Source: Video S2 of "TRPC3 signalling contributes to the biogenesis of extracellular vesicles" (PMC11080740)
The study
The authors use a pH-sensitive reporter to film extracellular vesicle release from SKOV3 human ovarian cancer cells, and test how calcium-related stimuli and the calcium channel TRPC3 bear on it.

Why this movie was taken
It belongs to a set filmed with and without drugs. From file order it is most likely the cell given 1.25 µM ionomycin (a calcium ionophore), filmed immediately after addition, but no label confirms this; it could be the untreated control (Video S1) or another treatment. One cell, single panel, transfected with CD81-pHluorin about 24 h earlier. Green is CD81 (a tetraspanin found on vesicles and the plasma membrane) fused to pHluorin, which is quenched in acidic compartments and fluorescent at neutral pH. TIRF shows only the region next to the coverslip. Cells were rinsed at pH 5.5, then imaged at pH 7.4 and 37°C. Stated rate 0.4 frames per second (2.5 s apart), about 5 min; 112 frames. Scale bar 10 µm.

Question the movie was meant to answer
Does the CD81-pHluorin signal at the cell's lower surface change over the recording, and if so where, when and for how long?

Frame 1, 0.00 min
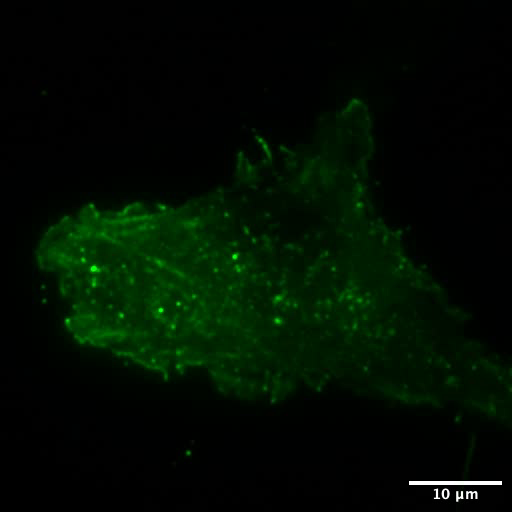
The cell is an adherent SKOV3 ovarian cancer cell that cycles CD81 between its plasma membrane and endosomes. Inside multivesicular bodies, CD81 sits on small intraluminal vesicles. In pHluorin-tetraspanin reporters the fluorophore normally faces the lumen, so acid quenches it there. When such a body fuses with the plasma membrane, its lumen meets the pH 7.4 medium and the reporter should light up within a fraction of a second, then fade as CD81 diffuses away or persist if vesicles stay trapped beneath the cell. Calcium promotes fusion in many secretory systems; if ionomycin was added here, it would raise cytosolic calcium and test whether that drives such events.

At the start, the cell already displays CD81 on its neutral-exposed surface: a dim sheet over the adherent membrane, with stronger signal in ruffled edges, linear folds at the broad end and thin protrusions, probably filopodia or retraction fibres. Many puncta stud the base, a few much brighter than the rest. These could be recently fused bodies, vesicles held under the cell, CD81-rich membrane patches or weakly acidic endosomes; one frame cannot separate them. Isolated spots on the coverslip beyond the cell are probably shed vesicles or membrane remnants. This is the baseline for judging new flashes.

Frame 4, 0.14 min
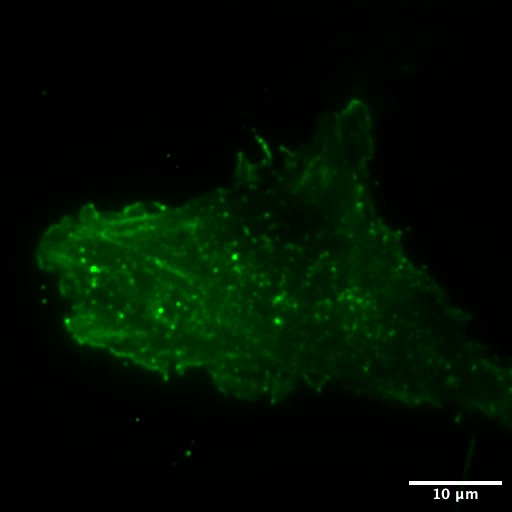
Over these first 8 seconds the cell shows no clear new fusion event: no punctum on its lower surface flares well above the baseline, and the brightest ones stay in place at similar intensity. That persistence argues against their being newly fused bodies whose CD81 is spreading freely into the membrane, which would usually fade over seconds. Vesicles held beneath the cell or stable CD81-rich patches fit better; freely moving endosomes fit less well, though docked, weakly acidic ones remain possible.

The plasma membrane is also nearly still. Its edges move by less than about 0.1 µm on average, and the folds keep their shape, so no ruffling is evident yet; the first frame looks softer only because it is more heavily compressed. A few faint spots appear on the coverslip away from the cell, only at the end of the interval; they may be drifting vesicles or debris settling, and cannot be traced to release here. If ionomycin is present, it has not yet produced a visible burst.

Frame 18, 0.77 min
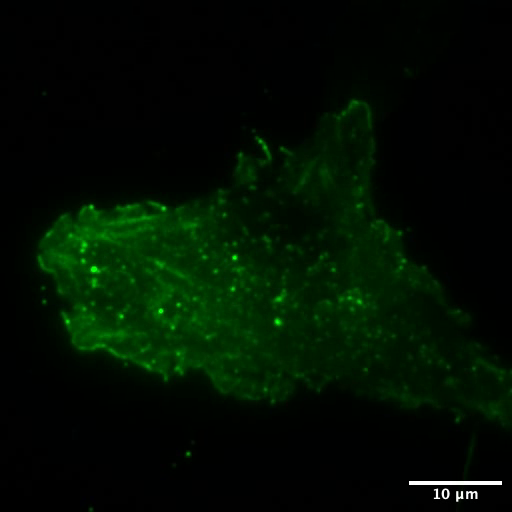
The cell now gives several abrupt CD81 onsets, the best near 0.54 min. In the broad lobe, close to a long-lived punctum, a spot lights up at 0.50 min, peaks at 0.54 min and is almost gone by 0.68 min. As its centre halves, CD81 signal rises around it, spreading irregularly to about 1 µm while the total barely falls for one frame. That fits a carrier fusing and its CD81 diffusing into the plasma membrane; a ruffle touching down could mimic it. In HeLa cells, fusion signals of CD81 and CD63 often last far longer (mean 107 s for CD63), while membrane deposition by VAMP2 carriers fades in about 2 s (PMC5839777). A flash this short may therefore be a small transport carrier rather than a multivesicular body.

Earlier, a spot nearer the cell centre brightens within one frame at 0.23 min and stays nearly constant, as expected if CD81 remains on vesicles trapped beneath the cell, or in a docked endosome. Brief flashes also occur beside a short row of long-lived puncta at 0.32 min and in the tail at 0.41 min. Beside the same row, another spot switches on at 0.72 min and is still lit at 0.77 min.

The margins ruffle, and most puncta persist. The onsets are scattered, not a synchronous burst, so they cannot be attributed to ionomycin.

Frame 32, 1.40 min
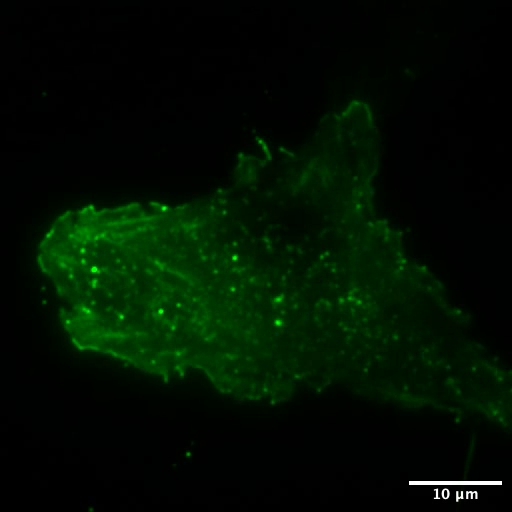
The cell keeps producing brief CD81 brightenings at one place, but no burst. In the broad lobe, the spot that switched on beside the short row of long-lived puncta stays lit, peaks at 0.95–0.99 min and is lost by 1.04–1.08 min, after about 20 s. A second flash then appears abruptly within 0.5 µm of it at 1.31 min and is gone by about 1.4 min. Repeated abrupt onsets with decay suggest a favoured fusion site, but an endosome or membrane fold repeatedly touching the TIRF layer there would look much the same. Elsewhere, a flash of about 5 s occurs at 0.81 min near the persistent spot close to the cell centre, and another fades over about 8 s in the tail from 1.22 min.

Near the notch in the lobe's margin, a spot appears at 1.22 min, becomes an elongated CD81 patch and persists at 1.40 min. Its streaky shape suggests membrane folding more than fusion. The notch itself begins to fill, its edge advancing locally by about 0.5–1.4 µm, probably through actin-driven spreading, whereas the rest of the lobe's edge moves by less than about 0.4 µm.

Most bright puncta stay fixed, supporting stable patches or trapped vesicles. If ionomycin is present, it has not visibly synchronised release by 1.40 min.

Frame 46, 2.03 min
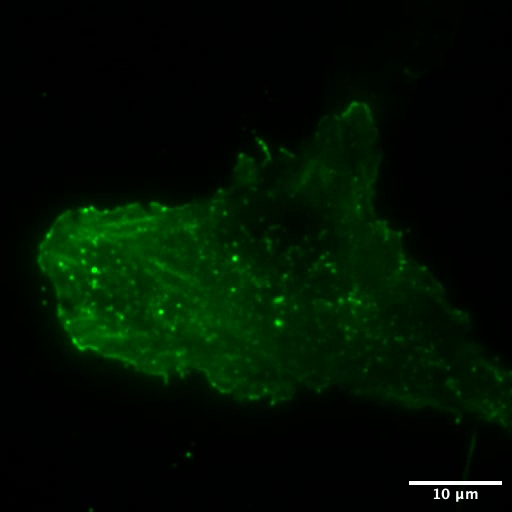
The cell is remodelling its leading membrane more than releasing vesicles: it gives only weaker, brief brightenings of about 5 s, in or near the patch beside the notch, at 1.53 and 1.76 min, and none spreads like the 0.54 min event. That CD81 patch becomes more diffuse by 2.03 min, while the notch goes on filling, by up to about 0.5 µm, and its edge becomes more continuous. This supports the earlier reading of a membrane fold, probably flattening as actin pushes the margin forward, and makes the brightenings there more likely membrane motion than fusion.

Near the lobe's outer edge, a small CD81 spot appears by about 1.5 min, hovers at a low level and roughly doubles from 1.9 to 2.03 min. Its gradual appearance fits an arriving endosome or a membrane fold better than abrupt fusion, though fusion with retained vesicles is not excluded.

Toward the cell centre, ring- and arc-like groups of puncta lose their outlines and rearrange, so this population is more mobile, perhaps weakly acidic endosomes. The brightest puncta remain fixed after two minutes, consistent with trapped vesicles or stable patches. Any ionomycin present has still not produced a visible burst.

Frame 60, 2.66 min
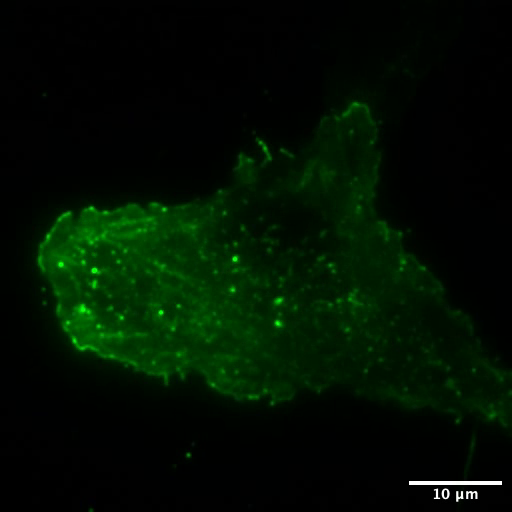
The cell produces two good candidates for fusion. Near its centre, just beyond the pair of long-lived bright puncta, a weak CD81 spot present since about 2.07 min brightens fourfold within one frame at 2.25 min. It falls to half in about 5 s and back to its faint starting level over 15–20 s, while the pair stays steady. The second appears at 2.52 min near the lower margin, where the broad lobe meets the cell body: a spot rises from nothing within one frame and decays over about 12 s. Sudden onset with a smooth decay fits a carrier opening to neutral medium and losing CD81 by diffusion or vesicle escape; at the first site the weak spot beforehand could be the docked, weakly acidic carrier. Neither shows a clear spreading halo, so brief visits by endosomes remain possible.

The small spot near the broad lobe's outer edge brightens until about 2.2 min and then holds. This slow rise favours CD81 accumulation or closer approach to the glass over a single abrupt fusion. Just inside the lobe's lower margin, the patchy CD81 cluster flashes at 2.07 min, flickers at 2.34 min and strengthens at 2.57–2.66 min.

The lobe's upper edge becomes more scalloped, probably through actin-driven ruffling. Candidate release remains sparse and unsynchronised.

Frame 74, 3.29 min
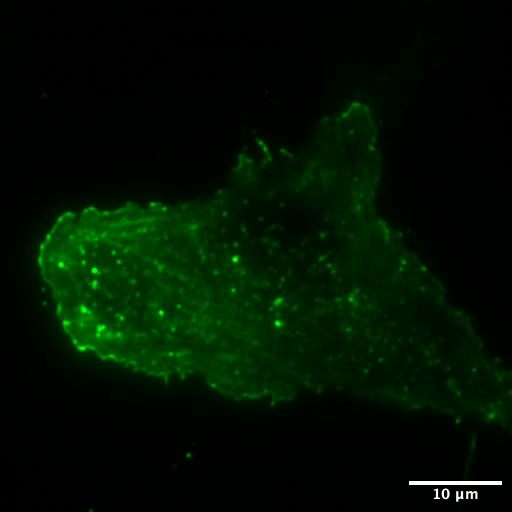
The cell gives a strong candidate fusion near its centre, between the two long-lived bright puncta. A CD81 spot rises from nothing within one frame at 2.70 min, turning the pair into a row of three, and fades to half over about 20 s. A multivesicular body that opens and retains some vesicles fits well; a docking endosome remains possible.

Near the lower margin of the broad lobe, a new CD81 cluster builds at the outer end of a linear membrane fold. Its puncta switch on one at a time, each within a single frame, at 2.88, 3.06 and 3.29 min; the 3.06 min one holds steady. The fold meanwhile shortens and fades. Separate abrupt onsets favour successive fusions, but the fading fold means that membrane settling closer to the glass is also possible.

The patchy cluster noted at 2.66 min flares at 2.70–2.75 min, then leaves a compact spot as its diffuse surround weakens. Membrane reshaping around stable or trapped CD81 explains that mixture better than one fusion.

A brief candidate flashes among the upper folds in a single frame at 2.97 min; fusion and a ruffle touching down both fit. The long-lived puncta hold steady, so activity remains local and unsynchronised.

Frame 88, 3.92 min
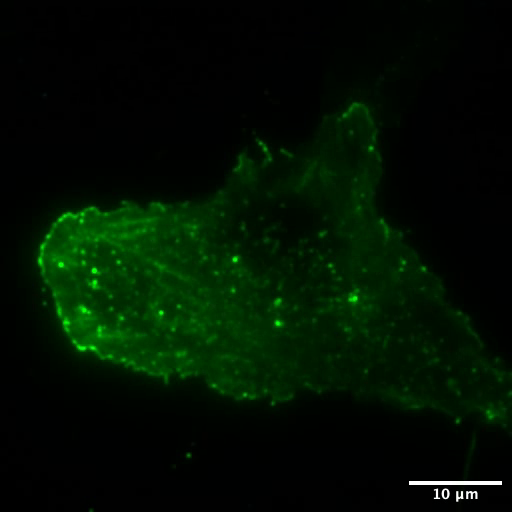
The cell now produces its strongest candidate for fusion with retained cargo, in its tapering half, beyond the central pair of long-lived puncta. A faint CD81 cluster there stays dim until 3.60 min, brightens sharply by 3.65 min, and is still bright at 3.92 min. A jump within about 3 s fits a multivesicular body opening to neutral medium, and persistence for at least 16 s suggests that CD81 stayed on vesicles trapped beneath the cell. The earlier weak signal may mark docked, weakly acidic endosomes, so endosomes clustering closer to the glass remain possible. Just above it, toward the upper projection, a separate CD81 spot appears from 3.51 min, peaks at 3.56 min and falls to half in about 11 s, a briefer candidate.

The new cluster near the broad lobe's lower margin loses part of its gain from about 3.5 min, but its main punctum holds while a linear fold reappears beside it. This mixture fits membrane movement around a core of retained or docked CD81; partial vesicle loss after fusion is also possible. The lobe's upper notch closes as its edge becomes continuous, probably through actin-driven protrusion. Most other puncta stay fixed, so candidate release remains local, without a cell-wide burst.

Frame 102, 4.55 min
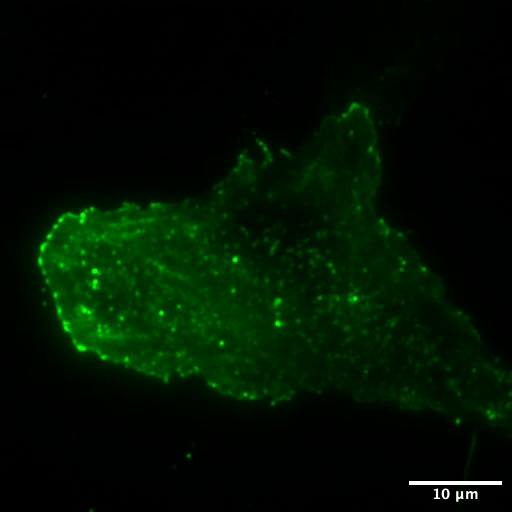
The cell gives another candidate fusion at the end of this interval. A compact CD81 spot lights up in the inner part of the broad lobe, toward its lower margin, at 4.55 min, with no comparable spot there at 4.46 min. Onset within about 5 s fits a multivesicular body opening to neutral medium, but only later frames can show whether its CD81 disperses, and an endosome entering the TIRF layer is still possible.

The cluster that brightened at 3.69 min is dimmer but still present after about 50 s. This supports retained vesicles or docked endosomes over CD81 spreading freely. The slowly built spot near the lobe's outer edge fades gradually from about 4.2 min, so it was a transient accumulation or contact with the glass, not a fixed patch.

In the tapering half, many small puncta become more distinct by 4.55 min, probably endosomes nearing the base, although a slight focus change could contribute. They show no synchronous flash, so candidate release remains sparse.

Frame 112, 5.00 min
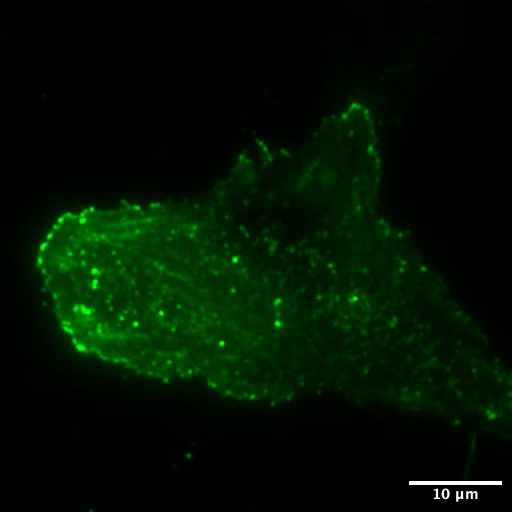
The cell produces several more abrupt CD81 onsets in the lower part of its broad lobe. A compact spot appears at 4.77 min near the lower margin and falls to about two thirds by 5.00 min. Another, brighter, appears at 4.91 min farther inside, absent at 4.86 min and almost unchanged at 5.00 min. Onset within about 3 s fits multivesicular bodies opening to neutral medium, the first with some CD81 dispersing and the second with most of it retained so far. Endosomes entering the TIRF layer remain possible.

The spot that appeared at 4.55 min stays bright and fixed for 27 s, so free diffusion of its CD81 is unlikely. Vesicles trapped beneath the cell, or a docked endosome, fit better. The older patchy cluster just inside the lower margin also widens in one step at 4.86 min, as new spots appear on either side of it; membrane folding or several carriers delivering CD81 could do this. Closer to the outer edge, a diffuse CD81 patch brightens slightly from about 4.73 min.

The nearby rim dims slightly, probably as the edge lifts or draws back from the glass. By the end, activity is still scattered and local; if ionomycin was present, it produced no visible cell-wide burst within five minutes.

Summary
This SKOV3 cell holds CD81 on its plasma membrane, where pHluorin shines at neutral pH, and probably also in acidic multivesicular bodies, where it is quenched. Fusion of such a body with the membrane should expose its CD81 abruptly, followed by fading as CD81 spreads or vesicles escape, or persistence if vesicles stay trapped.

From the start, the cell showed membrane CD81, folds and many puncta, several of which stayed in place throughout. Against this came scattered abrupt onsets. Brief ones occurred in the broad lobe (0.32, 0.54 and 1.31 min), the tail (0.41), near the centre (2.25), at the lower margin (2.52) and, less certainly, among the upper folds (2.97). Longer signals began near the centre at 0.23 min (lasting to the end) and 2.70 (about 20 s), in the tapering half (3.65, still visible at 5.00), and in the broad lobe (4.55 and 4.91, present at the end). Only the 0.54 min event showed CD81 spreading outward. Other clusters built up or faded around membrane folds. Meanwhile the broad lobe's notch filled and its rim became brighter and continuous, probably through actin-driven protrusion.

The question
Partly answered. The CD81 signal at the lower surface changes in two ways. Locally, about 38 abrupt onsets occurred over five minutes, some of them at folds or margins and therefore possibly membrane motion. They were spread through the recording without an early burst. About 20 fell to half within 11 s, several took 20–80 s, and the 0.23 min spot lasted over 4.5 min. More slowly, average CD81 signal in the broad lobe rose by nearly a fifth and the upper part of its rim more than doubled, while a fixed spot on the coverslip did not brighten.

The paper's first-listed movie, probably the untreated cell, shows a similar slow rise but only 14 comparable abrupt onsets over a larger area, about a quarter as many per unit area. That direction would suit stimulated release. However, it is one cell each, the cells differ in shape and density of puncta, and neither treatment is labelled. There is also no pre-addition baseline here, so the movie cannot show that ionomycin altered release. The lack of a burst does not rule it out: in MDA-MB-231 cells, 1.25 µM ionomycin raised CD63-pHluorin only after 2–6 min (PMC6080937).

Apart from the 0.54 min event no clear spreading was resolved at these intervals, so docked or passing weakly acidic endosomes remain possible elsewhere.

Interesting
1. Candidate events range from a few seconds to minutes. In HeLa cells, CD81 and CD63 fusion signals are long and CD9 signals shorter, which was read as vesicle secretion versus membrane deposition (PMC5839777). The brief flashes here may thus be carriers adding CD81 to the plasma membrane, and the persistent ones vesicles tethered beneath the cell. Confidence is low to moderate. Faster TIRF, a brief pH 5.5 wash (which should quench exposed CD81 but spare sealed endosomes) and CD63 or CD9 reporters would test this.

2. Beside a short row of long-lived puncta in the broad lobe, separate spots switched on within about 1 µm of each other at 0.32, 0.72 and 1.31 min. This could be a preferred fusion site or one unstable endosome or fold touching the glass. Confidence is low. Labelling docking proteins such as Rab27a, with faster TIRF, would help.

3. The broad lobe's rim changes from ruffled and notched to continuous, brighter and increasingly beaded. The beads could be adhesion-associated CD81 patches, tiny protrusions or budding ectosomes. The change is clear, but its cause is a guess. Actin and adhesion markers, actin inhibition and correlative electron microscopy could separate these.

4. Of two thin CD81-bearing processes between the broad lobe and the upper projection, the shorter one contracts from about 1.4 to 0.8 µm and brightens, mostly after 4 min, while the longer keeps its length. It may be a retraction fibre drawing into a bead; in other cells, migrasomes form by tetraspanin-dependent swelling of such fibres (PMC9950420). Confidence is low. Longer filming with a membrane dye, TSPAN4 labelling and electron microscopy would test it.

